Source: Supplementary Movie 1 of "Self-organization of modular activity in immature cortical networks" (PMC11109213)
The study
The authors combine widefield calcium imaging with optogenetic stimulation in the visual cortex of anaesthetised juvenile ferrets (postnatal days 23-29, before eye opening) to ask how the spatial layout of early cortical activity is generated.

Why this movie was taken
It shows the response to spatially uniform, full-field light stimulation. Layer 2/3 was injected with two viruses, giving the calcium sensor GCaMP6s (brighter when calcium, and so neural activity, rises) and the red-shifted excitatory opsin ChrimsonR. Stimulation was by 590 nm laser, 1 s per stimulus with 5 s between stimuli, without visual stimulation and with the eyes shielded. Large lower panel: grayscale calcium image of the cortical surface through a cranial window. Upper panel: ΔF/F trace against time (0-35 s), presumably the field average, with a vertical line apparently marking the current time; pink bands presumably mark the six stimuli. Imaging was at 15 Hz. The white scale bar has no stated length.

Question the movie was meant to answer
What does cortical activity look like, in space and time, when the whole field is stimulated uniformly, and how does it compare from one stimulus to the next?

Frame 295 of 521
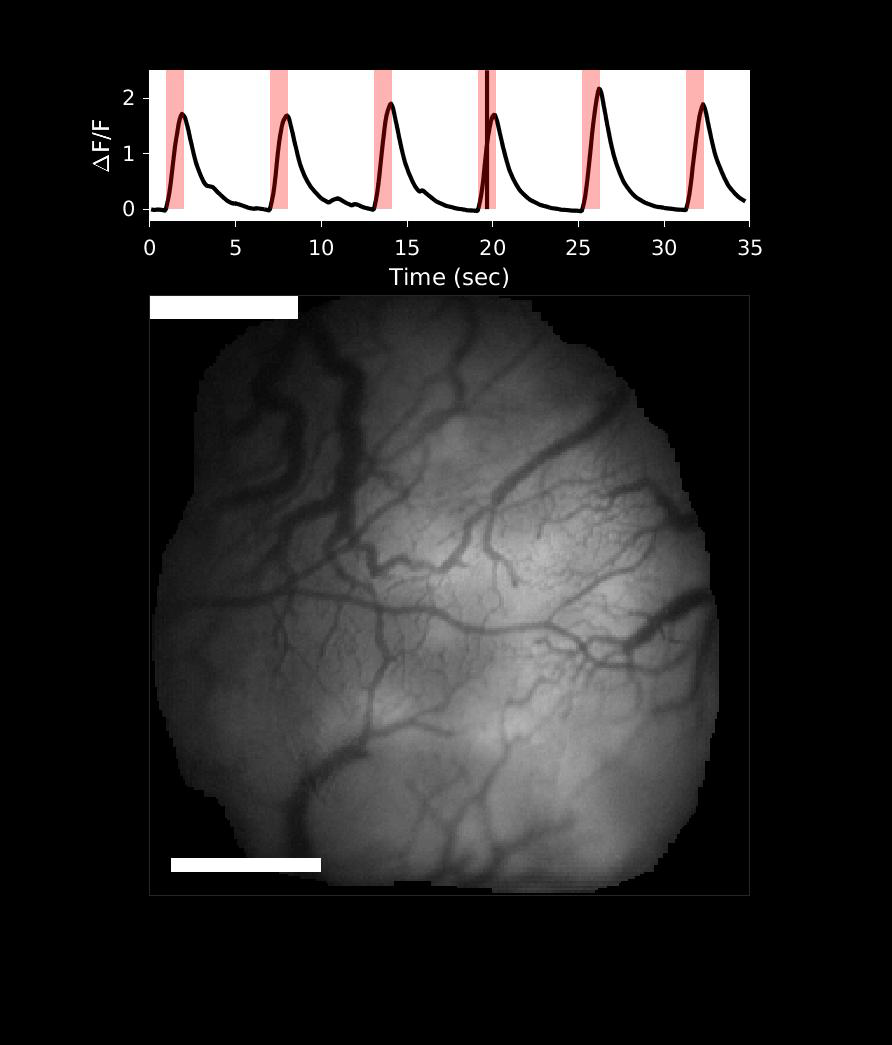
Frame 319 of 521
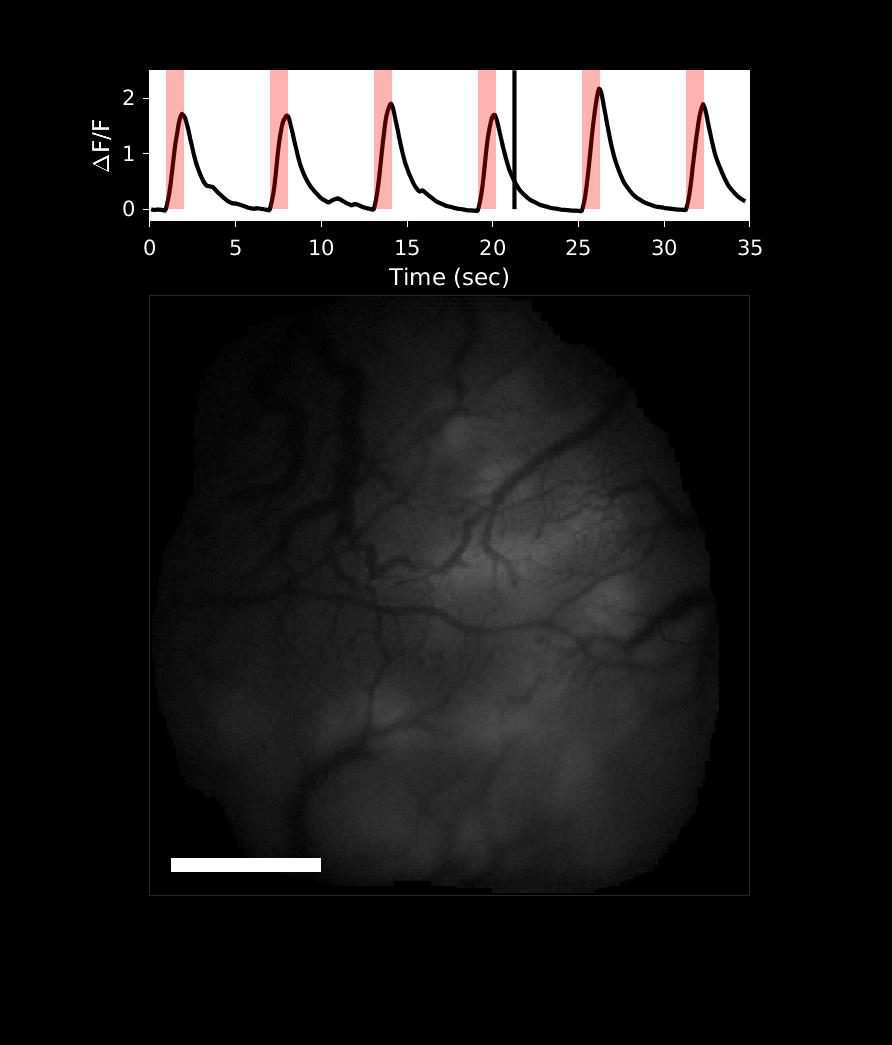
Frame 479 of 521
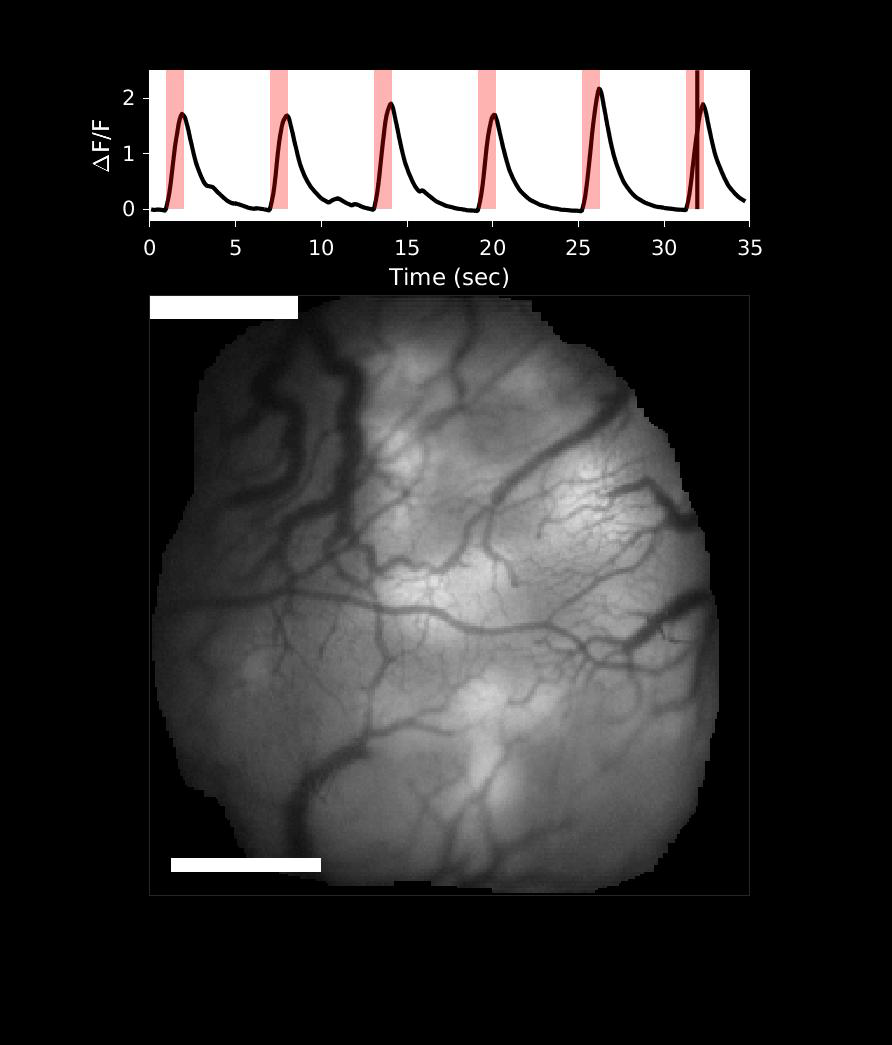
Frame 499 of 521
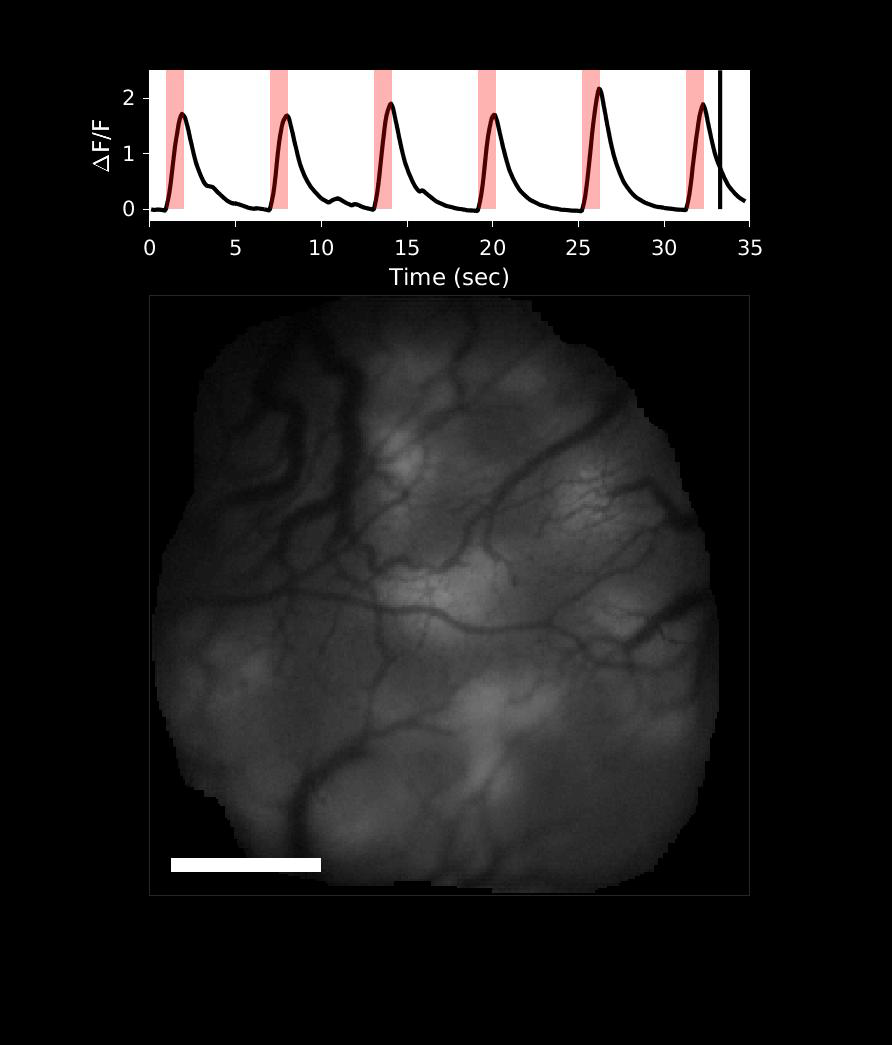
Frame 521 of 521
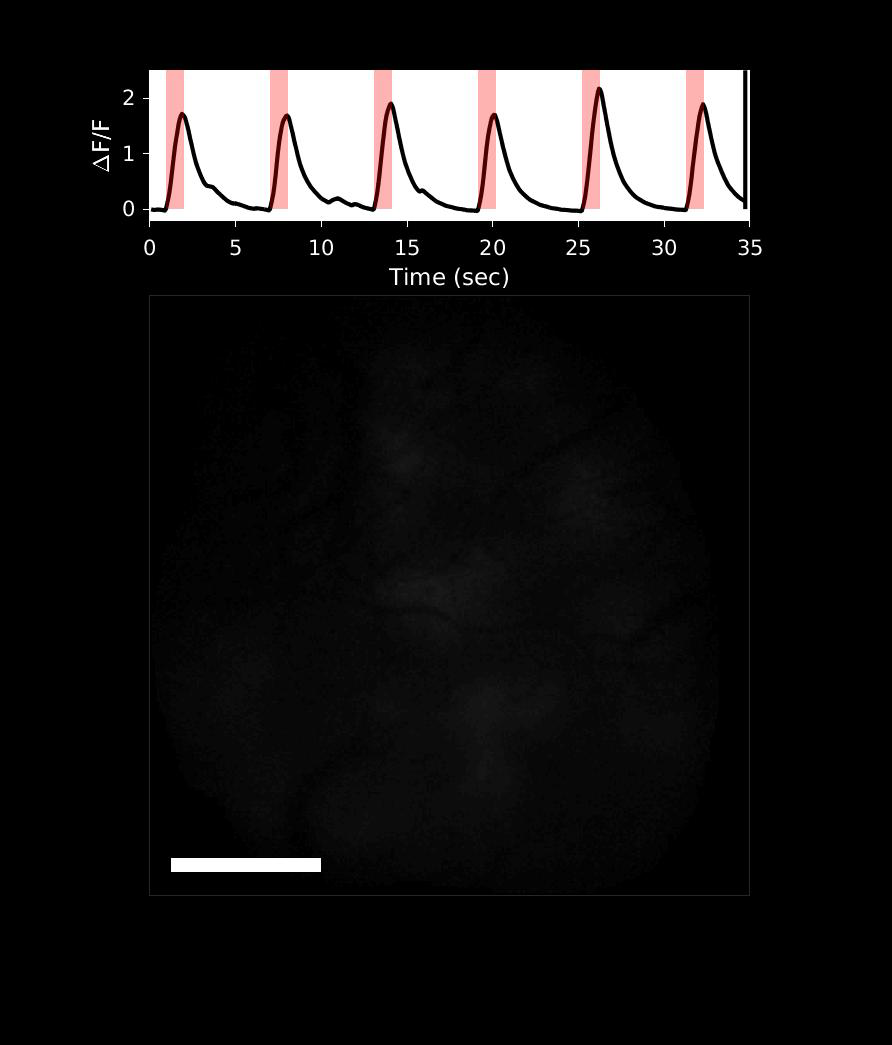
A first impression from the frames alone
The driven layout moves to a different pattern between pulse four and pulses five and six. Seen: in the sixth response a patch beside the large upper vessel is strong, the central domain lies nearer that vessel, the lower domain is branched, and the lower-vessel patch of pulses three to five is weak. The notes give correlations of 0.68-0.79 among pulses one to four and 0.72 between five and six, but only 0.38-0.45 between pulse six and the first four. The change follows an interval with no dark event. Some of it may begin earlier: the rounded patch near the vessel opposite the weak flank is already strong in pulse four. Inference: fixed expression can scale a pattern but does not readily rearrange it, so the network may have several favoured patterns and a slow state variable (anaesthesia, inhibition, adaptation) may select among them.

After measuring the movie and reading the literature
Evoked cortical pattern is rearranged over six pulses
When young ferret visual cortex is lit evenly six times, the patches that light up are rearranged by the last pulse, with the fifth pulse about halfway; whether this is slow drift, a jump or chance cannot be settled from six pulses, and the paper already prints five of these six patterns as an example of variability.

The tests that would decide between drift, switch and chance need many consecutive trials, and this movie has six pulses from one animal. No other movie exists, and laser uniformity and anaesthetic depth cannot be checked. What follows is limited to this recording.

Seen: even light evokes patches of activity, and the layout changes. Pulse 6 correlates less with every one of pulses 1-4 than any of those four do with each other, in 4 of 4 comparisons at each of four response phases. On the falling phase the first four correlate 0.66-0.74, pulse 6 with them 0.44-0.54, and pulses 5-6 0.74. A patch beside the upper vessel grows from about 1.0 to 1.38 and 1.59 times the field mean. Vessels stay in place and sharp, so motion and focus are rejected.

The clean boundary after pulse 4 is not supported. Pulse 5 is about half old and half new pattern, neighbouring pulses show no break in similarity, and a trend and a step fit equally well. The lower-vessel patch is already weak in pulse 5.

Similarity falls with pulse separation over the full sequence (p 0.003 rise, 0.008 fall; 42 of 48 settings at or below 0.05). Against slow drift, pulses 1-4 alone show no significant order, and leaving out pulse 5 or 6 weakens the effect. The test was also chosen after seeing the data. Drift is one possibility, independent draws another, and a switch is not excluded.

Mechanism is untested here. The paper offers one: recurrent excitation and inhibition amplify varying noise. It reports variable patterns in 8 animals, modules lost under glutamate block in 3 experiments, and overlap with spontaneous patterns in 8 of 8 animals. Desensitisation of the brightest spot may contribute, but removing that quadrant leaves the order trend. Gap events show no consistent effect on the next pulse.

The core is already in print. The review file calls this movie the unfiltered version of Fig. 2e, and by eye movie pulses 2-6 are its trials 1-5, new layout included. The authors present it as trial-to-trial variability. Their correlation matrices are sorted by similarity and I found no analysis of trial order. The nearest other paper I opened, PMC12160389, finds recurring spontaneous motifs and suggests attractor-like dynamics. What remains is one cheap question: does correlation fall with trial separation in the existing 40-trial sets, compared with shuffled order?

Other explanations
1) Independent draws, pulses 5 and 6 alike by chance. For: authors' model draws spatially uncorrelated noise (Fig. S5); six pulses from an example window; no significant order in pulses 1-4. Against: full-sequence permutation p 0.003-0.008 at the main filter, 42 of 48 settings at or below 0.05 (settings not independent). About 0.45.
2) Discrete switch between favoured states (first reader). For: {5,6} is the best of 31 groupings; pulse 6 is 4 of 4 outside the early range; sorted matrices in Fig. 2i and 6b show some blocks. Against: pulse 5 halfway, no break in adjacent similarity, trend fits equally. Not excluded; about 0.15.
3) Local opsin desensitisation or adaptation of the hot lower-right spot. For: its fall; trial-by-trial decline of opsin responses is known for C1V1 under two-photon imaging. Against: without that quadrant the order trend stays (-0.88 rise, -0.58 fall), other domains grow, mean response does not fall. Contributor at most, about 0.2.
4) Gap events steer the next pattern. For: events precede 3 of the first 4 pulses and neither of the last 2, and pulse 1 starts with a bright lower-right spot at onset. Against: event-site gain in the next pulse goes up in 2 of 3 and down in 1 of 3. About 0.15; too few gaps.
5) Motion, refocus, saturation, display scaling: below 0.03. Running 30-s baseline: could scale local gain, unlikely to move domains. Laser non-uniformity between pulses: not testable, judged below 0.05.
Rivals 1-4 overlap, so these do not sum to 1.

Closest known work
PMC11109213 (source, opened): same recording and same change of layout, plotted as variability. Left over: order in time, which these six pulses cannot establish.
PMC12160389 (opened, passages): spontaneous motifs in ferret before eye opening recur throughout hours of imaging, predictable to about 1 s, possible attractor regime. Same cortex and age range, favoured-pattern idea already raised; differs in being spontaneous and, in passages read, not testing similarity over 6-30 s.
PMC7963484 (opened, passages): mouse V1 spontaneous event amplitude follows preceding activity; history dependence of amplitude, not layout.
PMC12831606 (opened, passages): opsin responses decline trial by trial, also network-wide; C1V1, two-photon.
PMC6037755, PMC3240273 (abstract openings only): slow shared-state fluctuations; modelled state switching.

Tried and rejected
Motion and refocus; saturated peaks (matched frames); vessel imprint (masked, log, local-contrast, ratio versions); hot spot as sole cause; consistent effect of gap events (1 of 3 down, 2 of 3 up). Step versus trend: indistinguishable. Drift within the first four pulses: not detected, low power. Ratio-to-mean correlations are negative by construction and not used as main evidence. My earlier title, 'gradual', was too strong and is withdrawn.

